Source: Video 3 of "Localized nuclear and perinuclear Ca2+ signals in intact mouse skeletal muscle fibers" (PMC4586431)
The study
The authors enzymatically isolate intact skeletal muscle fibers, possibly with attached satellite cells, from toe interossei muscles of adult wild-type C57 mice. They image calcium by confocal microscopy together with a dye that locates nuclei, mostly during treatment with a hypertonic solution (about 420 mOsm, 50 mmol/l CaCl2).

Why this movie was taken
To record calcium and nuclear position together in one fiber. Single merged panel: green is the calcium indicator Fluo-4 AM (brighter when calcium rises); red appears to be the DNA dye HCS NuclearMask Deep Red, marking nuclei. A yellow arrow at upper left is an added label. The file has no caption; hypertonic treatment without a blocker is likely but not stated for it. Images in the study took 0.82 s each, so 16 frames would span about 12 s if consecutive. No clock is printed; the scale bar is probably 10 µm.

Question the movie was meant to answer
Does calcium change in this part of the fiber, and if so, where and over what area relative to the nuclei?

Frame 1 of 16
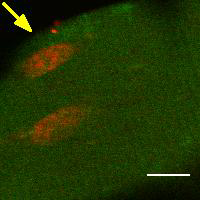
This is part of one isolated mouse toe-muscle fiber, a multinucleated cell whose nuclei normally sit just under the plasma membrane among contractile myofibrils. In resting muscle, pumps load calcium into the sarcoplasmic reticulum. Excitation makes voltage sensors in the T-tubules open ryanodine receptors, and the released calcium triggers contraction. The reticulum is continuous with the nuclear envelope, and nuclear pores let calcium pass between cytosol and nucleoplasm, so a local release can also reach a nucleus. In intact mammalian fibers, spontaneous release is normally held in check. Osmotic stress is known to weaken that restraint and evoke local release in wild-type fibers, more so when external calcium is high [PMC2575405]. The movie asks whether such an event occurs here, and whether it stays in the cytosol or involves nuclei.

At this moment calcium looks low through most of the fiber, but not at one stretch of its edge. About 15 µm beyond the nucleus near the arrow, Fluo-4 in a patch about 2 µm wide against the membrane is roughly half again as bright as the cytoplasm beside it, with a weaker patch between the two. These may be calcium release or entry already under way, or dye held at the surface; one image cannot separate them. Two elongated nuclei, roughly 13 to 15 µm long if the bar is 10 µm, show patchy NuclearMask signal, probably denser chromatin. One lies close to the fiber edge, near the arrow. They are probably myonuclei, but an attached satellite cell cannot be excluded from DNA dye alone.

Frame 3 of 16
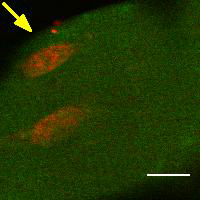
The fiber starts no new calcium release in these two images, and the local signal it began with is fading. Fluo-4 in the brighter patch against the membrane falls by roughly an eighth, and the weaker patch between it and the nucleus near the arrow sinks to the level of the surrounding cytoplasm. A dye-rich deposit should hold its brightness, so falling signal fits calcium being cleared by SERCA, buffers and diffusion after earlier release or entry, although slow loss of dye at the surface could look the same.

Elsewhere Fluo-4 stays low and even, including beside and over both nuclei, so leak and pumping are probably matched there. The fiber does not contract, since both nuclei keep their position and shape. If the frames are consecutive, this covers only about 1.6 s. At 0.82 s per image, brief sparks, which last tens of milliseconds in other muscle recordings, could be missed, so the quiet applies to slower or larger events.

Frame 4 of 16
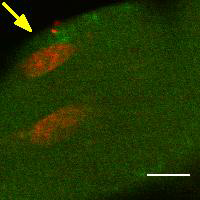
Calcium rises abruptly in a thin layer of cytoplasm outside the nucleus near the arrow. Fluo-4 increases by about half over the previous image in a patch about 2.5 µm wide, about 1 µm from the nuclear border and 3 to 4 µm beneath the membrane, where signal had been flat. A second, narrower spot rises by a similar fraction about 8 µm from that nucleus, just inside the same edge, and a weaker one appears near the opposite edge. These gains are several times the flicker of quiet cytoplasm, so this is a real set of local calcium rises. The deeper cytoplasm and both nuclei stay at their earlier level.

The small, separate patches probably come from clusters of ryanodine receptors opening on the reticulum; if the solution is hypertonic, shrinkage would strain the T-tubule–reticulum junctions and loosen voltage-sensor restraint. SERCA and calcium-binding proteins such as parvalbumin would keep each rise from spreading. Local calcium entry across the membrane could look similar, since Fluo-4 does not report the source. The nuclei have not shifted, so there is no sign of contraction.

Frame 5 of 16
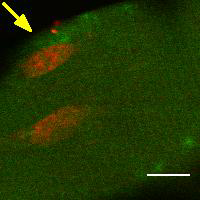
The fiber's local calcium release now reaches its widest extent so far, with patches raised at both edges at once. The patch beside the nucleus near the arrow is still the strongest: Fluo-4 rises slightly further and the signal extends along the outer side of the nucleus. Along the same edge, the neighbouring raised area now peaks about 2 µm nearer the nucleus, so an adjacent group of channels has probably opened. Near the opposite edge, more than 20 µm from either nucleus, a new round spot about 2 µm across brightens by over 40% in one image, and a weaker one appears about 9 µm from it.

Separate patches with quiet cytoplasm between them fit small groups of ryanodine receptors opening locally, and their size is close to that of calcium sparks in frog fibers [PMC7769825]. Their near coincidence over two images hints at a shared stress rather than wholly independent openings, though chance is possible, as is local calcium entry. Diffusion, buffering and SERCA uptake probably keep each rise small. Both nuclei as a whole keep their Fluo-4 level; only the corner of the nucleus next to the patch is about 10% brighter, which may be blur from the cytosolic patch or slight entry of calcium. Neither nucleus shifts, so there is no visible contraction.

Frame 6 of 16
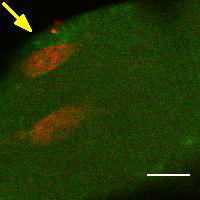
The fiber is clearing much of its local calcium, but one new group of channels has opened. The round spot near the opposite edge loses about half its rise in one image and its weaker neighbour nearly all. Along the edge near the arrow, the spots farther from the nucleus return to baseline. A rise and decay in one place fits release better than unevenly loaded dye; ryanodine receptors there probably closed or opened less often while diffusion, buffers and SERCA removed the calcium. Signal that outlasts an image is slower than a single spark, so repeated openings are likely, although each image samples a site only once.

Beside the nucleus near the arrow, the Fluo-4 patch keeps about half of its peak rise, so calcium there falls more slowly than at the neighbouring edge spots. A separate spot under 2 µm wide now stands out just inside the membrane at the arrow tip, about 50% above its resting level, where a weaker rise began one image earlier. It lies about 6 µm from the patch and within 2 µm of the nucleus, so a neighbouring group of ryanodine receptors has probably opened. Neither nucleus gains clear Fluo-4 signal or moves, so calcium remains in the cytoplasm near the fiber edges.

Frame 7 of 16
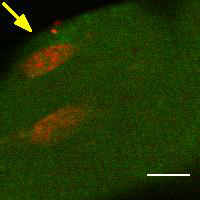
The fiber has cleared nearly all of its small calcium rises, except beside the nucleus near the arrow. The site near the opposite edge is back at its starting level, completing a rise and fall over two to three image intervals. The spot at the arrow tip has also returned to baseline within one image, so whatever opened there, probably a small group of ryanodine receptors, closed in less than a second and its calcium was removed quickly.

The patch between the nucleus and the membrane is still raised by roughly a quarter to a third, but it keeps falling from its peak two images ago. That slow decline does not fit locally dense dye, which would hold its brightness. It fits repeated channel openings that are becoming rarer, or a slowly closing leak, with SERCA and buffers clearing what remains. No new site has been recruited in this image, so the reticulum is probably again under restraint. Neither nucleus gains Fluo-4 signal or shifts, so there is still no sign of nuclear calcium entry or contraction.

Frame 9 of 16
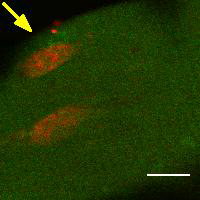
The fiber continues to recover, with calcium beside the nucleus near the arrow still falling toward rest. The Fluo-4 patch there drops to about 10% above its resting level, without spreading, which continues the slow decline from its peak and argues further against fixed dense dye. A small rise of about 20% appears at the arrow-tip site in the first of these images and is gone in the next, probably a weaker reopening of the same group of ryanodine receptors.

Farther along that edge, the patch that was bright from the first image, and has been dimming ever since, loses its remaining excess by the second image. A decline over about seven image intervals is too slow for a spark; it fits a sustained leak or entry that has closed, or dye lost from the surface. Near the opposite edge, signal in the latest image is no higher than the flicker allows, so it is not evidence of a new release. Both nuclei keep their position, shape and low Fluo-4 signal, so neither contraction nor a nuclear calcium rise is visible.

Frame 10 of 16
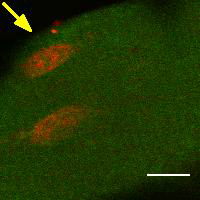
The fiber has now cleared the calcium rise beside the nucleus near the arrow. Fluo-4 in that patch is within a few per cent of its level before the rise, ending a smooth fall spread over about five images rather than a sudden loss. Its exponential time constant is about 2 s if the frames are consecutive. Fixed dye would not behave this way. A single spark should end far sooner, so the patch was probably fed by repeated openings of ryanodine receptors, or by a leak, that declined while SERCA, buffers and diffusion removed the calcium.

The arrow-tip site and the sites near the opposite edge are also at their resting level, so the fiber is as quiet here as at any point so far. NuclearMask brightness and outline of both nuclei are unchanged, which makes a focus shift an unlikely cause of the fall. Neither nucleus gains Fluo-4 signal or shifts, and there is no visible contraction.

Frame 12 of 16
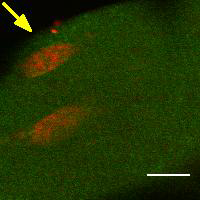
The fiber remains near rest, with calcium beside the nucleus near the arrow holding at the level it had before its rise. Fluo-4 there stays flat over these two images, so release at that site has stopped and has not restarted.

One weak exception appears in the first image: Fluo-4 rises by just under a fifth at a spot near the membrane, about 6 to 7 µm from that nucleus and where an earlier release occurred, then is gone in the next. It is only slightly larger than the strongest flicker in quiet cytoplasm, so it may be a few ryanodine receptors reopening or no event at all. Near the opposite edge, the earlier release sites stay at their resting level.

Both nuclei keep their low Fluo-4 signal, position and shape, so neither nuclear calcium entry nor contraction is visible. If the solution is hypertonic, the restraint on ryanodine receptors is probably largely holding in this plane at this moment.

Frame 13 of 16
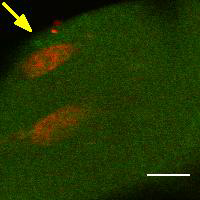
Calcium rises again at the arrow tip, in the thin layer of cytoplasm between the plasma membrane and the nucleus. Fluo-4 there jumps by over 40% in one image in a spot under 2 µm wide, about 1.5 µm inside the membrane and 2 µm from the nucleus. This is the same place that brightened in frame 6 and more weakly in frame 8, so one small group of ryanodine receptors is probably reopening from time to time; intermittent calcium entry at a weak point in the membrane could also repeat in this way. The larger patch farther along the outer side of the nucleus stays at rest, so the two sites act separately.

The rise stays on the membrane side: neither nucleus gains Fluo-4 signal, and the deeper cytoplasm remains low. Diffusion into buffers and SERCA uptake are probably limiting its spread. The sites near the opposite edge are also quiet, so the two edges are not acting together here. Neither nucleus shifts, so no contraction is visible.

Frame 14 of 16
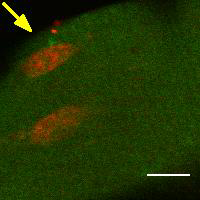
Calcium now rises at a new point against the nucleus near the arrow, while the arrow-tip site falls quiet. Fluo-4 increases by about a quarter in a compact spot under 2 µm wide, less than 1 µm from the nucleus's outer border, and the tip site about 3 µm away is back at its resting level. The frame 13 release therefore did not build into a larger one. Probably one group of ryanodine receptors closed as another, slightly deeper, opened, with SERCA and buffers clearing the first site. Calcium spreading from the first site could have triggered the second, but with one image at each site the movie cannot show that. A general focus change should not dim one spot while brightening its neighbour.

The spot touches the nuclear border, but Fluo-4 does not rise inside the nucleus, so the calcium still appears perinuclear and cytosolic. Near the opposite edge, a faint patch shows close to the membrane, too weak to call a release. Neither nucleus shifts, so no contraction is visible.

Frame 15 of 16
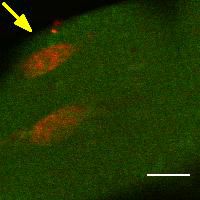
The fiber clears most of the calcium rise at the nucleus's outer border near the arrow. Fluo-4 there loses about two thirds of its gain within one image, leaving a small, dim remainder between nucleus and membrane. That fits a brief opening of a few ryanodine receptors, with the calcium then diffusing and being taken up by buffers and SERCA. The arrow-tip site stays at rest, so the releases at these two neighbouring points remain separate in time.

A weak patch about 2 µm wide appears deeper in the fiber, between the two nuclei and about 3 µm from the one near the arrow, with Fluo-4 up by about a quarter. It exceeds the flicker of quiet cytoplasm, but its outline follows a compression block and it is seen once, so a deep release is possible rather than shown.

Neither nucleus gains Fluo-4 signal, so there is still no sign that calcium crossed the envelope. The cytoplasm shows no wave, and signal near the opposite edge is at its resting level. Both nuclei stay in place, so no contraction is visible.

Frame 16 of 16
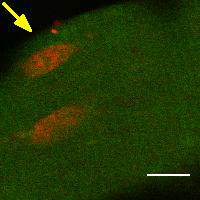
The fiber ends the movie at rest, with no calcium release rising above the flicker. The patch beside the nucleus near the arrow, the arrow-tip site and the spot at the nuclear border all sit close to their resting Fluo-4 level, the weak patch between the nuclei is gone, and the sites near the opposite edge are quiet. SERCA and buffers have therefore restored low calcium everywhere in this plane.

Across the movie, release is clearest in frames 4 to 6, when the patch beside the nucleus and several spots near both edges rise together, and it returns briefly near the arrow in frames 13 and 14. Ryanodine receptor openings probably remained few and local, since no rise grew into a wave. Neither nucleus gains Fluo-4 signal as a whole or shifts, so this plane shows small cytosolic events near the edges, several of them close to a nucleus, without a nuclear calcium rise or contraction. Without a control or a known treatment, their cause stays open.

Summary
A muscle fiber keeps cytosolic calcium low by holding ryanodine receptors shut on the sarcoplasmic reticulum while SERCA pumps calcium back. Times assume consecutive images at 0.82 s. At the start, Fluo-4 was low except in patches along the edge near the arrow; the brightest, about 15 µm beyond the nucleus, dimmed until frame 9 (about 6.6 s). In frame 4 (about 2.5 s), calcium jumped by about half in a patch beside the arrow-side nucleus and at a spot farther along that edge, and by frame 5 (about 3.3 s) also at spots near the opposite edge. The opposite-edge spots cleared by frame 7 (about 4.9 s), while the patch beside the nucleus decayed with a time constant of about 2 s and was near rest by frame 10 (about 7.4 s). This fits local release cleared by diffusion, buffers and SERCA, although local entry is possible. A small site at the arrow tip fired in frame 6 and again in frame 13 (about 9.8 s), followed in frame 14 by a spot at the nuclear border 3 µm away. By frame 16 (about 12.3 s) the fiber was at rest. No wave or contraction appeared.

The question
Yes: calcium changes, in separate patches about 2 to 3 µm wide, mostly within about 6 µm of the fiber edges. Frames 4 and 5, compared with frames 3 and 10, show this best. The largest patch lies between the plasma membrane and the outer side of the arrow-side nucleus, within about 1 µm of the nucleus; two more sites near it, at the arrow tip and the nuclear border, are also within 2 µm of the nucleus. Others lie farther along the same edge, or near the opposite edge more than 20 µm from either nucleus. Neither nucleus as a whole changes its Fluo-4 level by more than about 3%. In the study's Video 2, a nucleus brightened by about 15% over its usual level and this stayed visible in the merged panel, so a similar rise would have shown here. Only the nuclear corner beside the patch brightened by about 10% in frame 5, which may be blur. The rises are therefore cytosolic and often perinuclear. The treatment is not stated, so the movie cannot show the cause.

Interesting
Two compact NuclearMask-positive bodies sit at the fiber edge beside the main patch and stay fixed throughout. They could be DNA fragments from a damaged neighbouring cell, or autofluorescent or dye-trapping organelles. Their presence is certain, their identity is not. Unstained controls, a second DNA dye and a membrane marker would separate these.

Sites near both edges, more than 25 µm apart, rose within the same two images, and the arrow-tip site then fired again alone. A shared stress may have acted on many junctions at once, while a few stay prone to repeated release; chance clustering is also possible. My confidence in the timing is high and in the cause low. Faster imaging with a calcium-insensitive reference dye, with and without ryanodine receptor block or external calcium removal, would test this.

The centre of the second nucleus lies roughly 15 µm from the nearest visible edge. The optical plane may graze the fiber surface, which would make my "deeper cytoplasm" partly subsurface; less likely, the nucleus is internal, as in regenerated fibers. A z-stack with a membrane dye would decide.

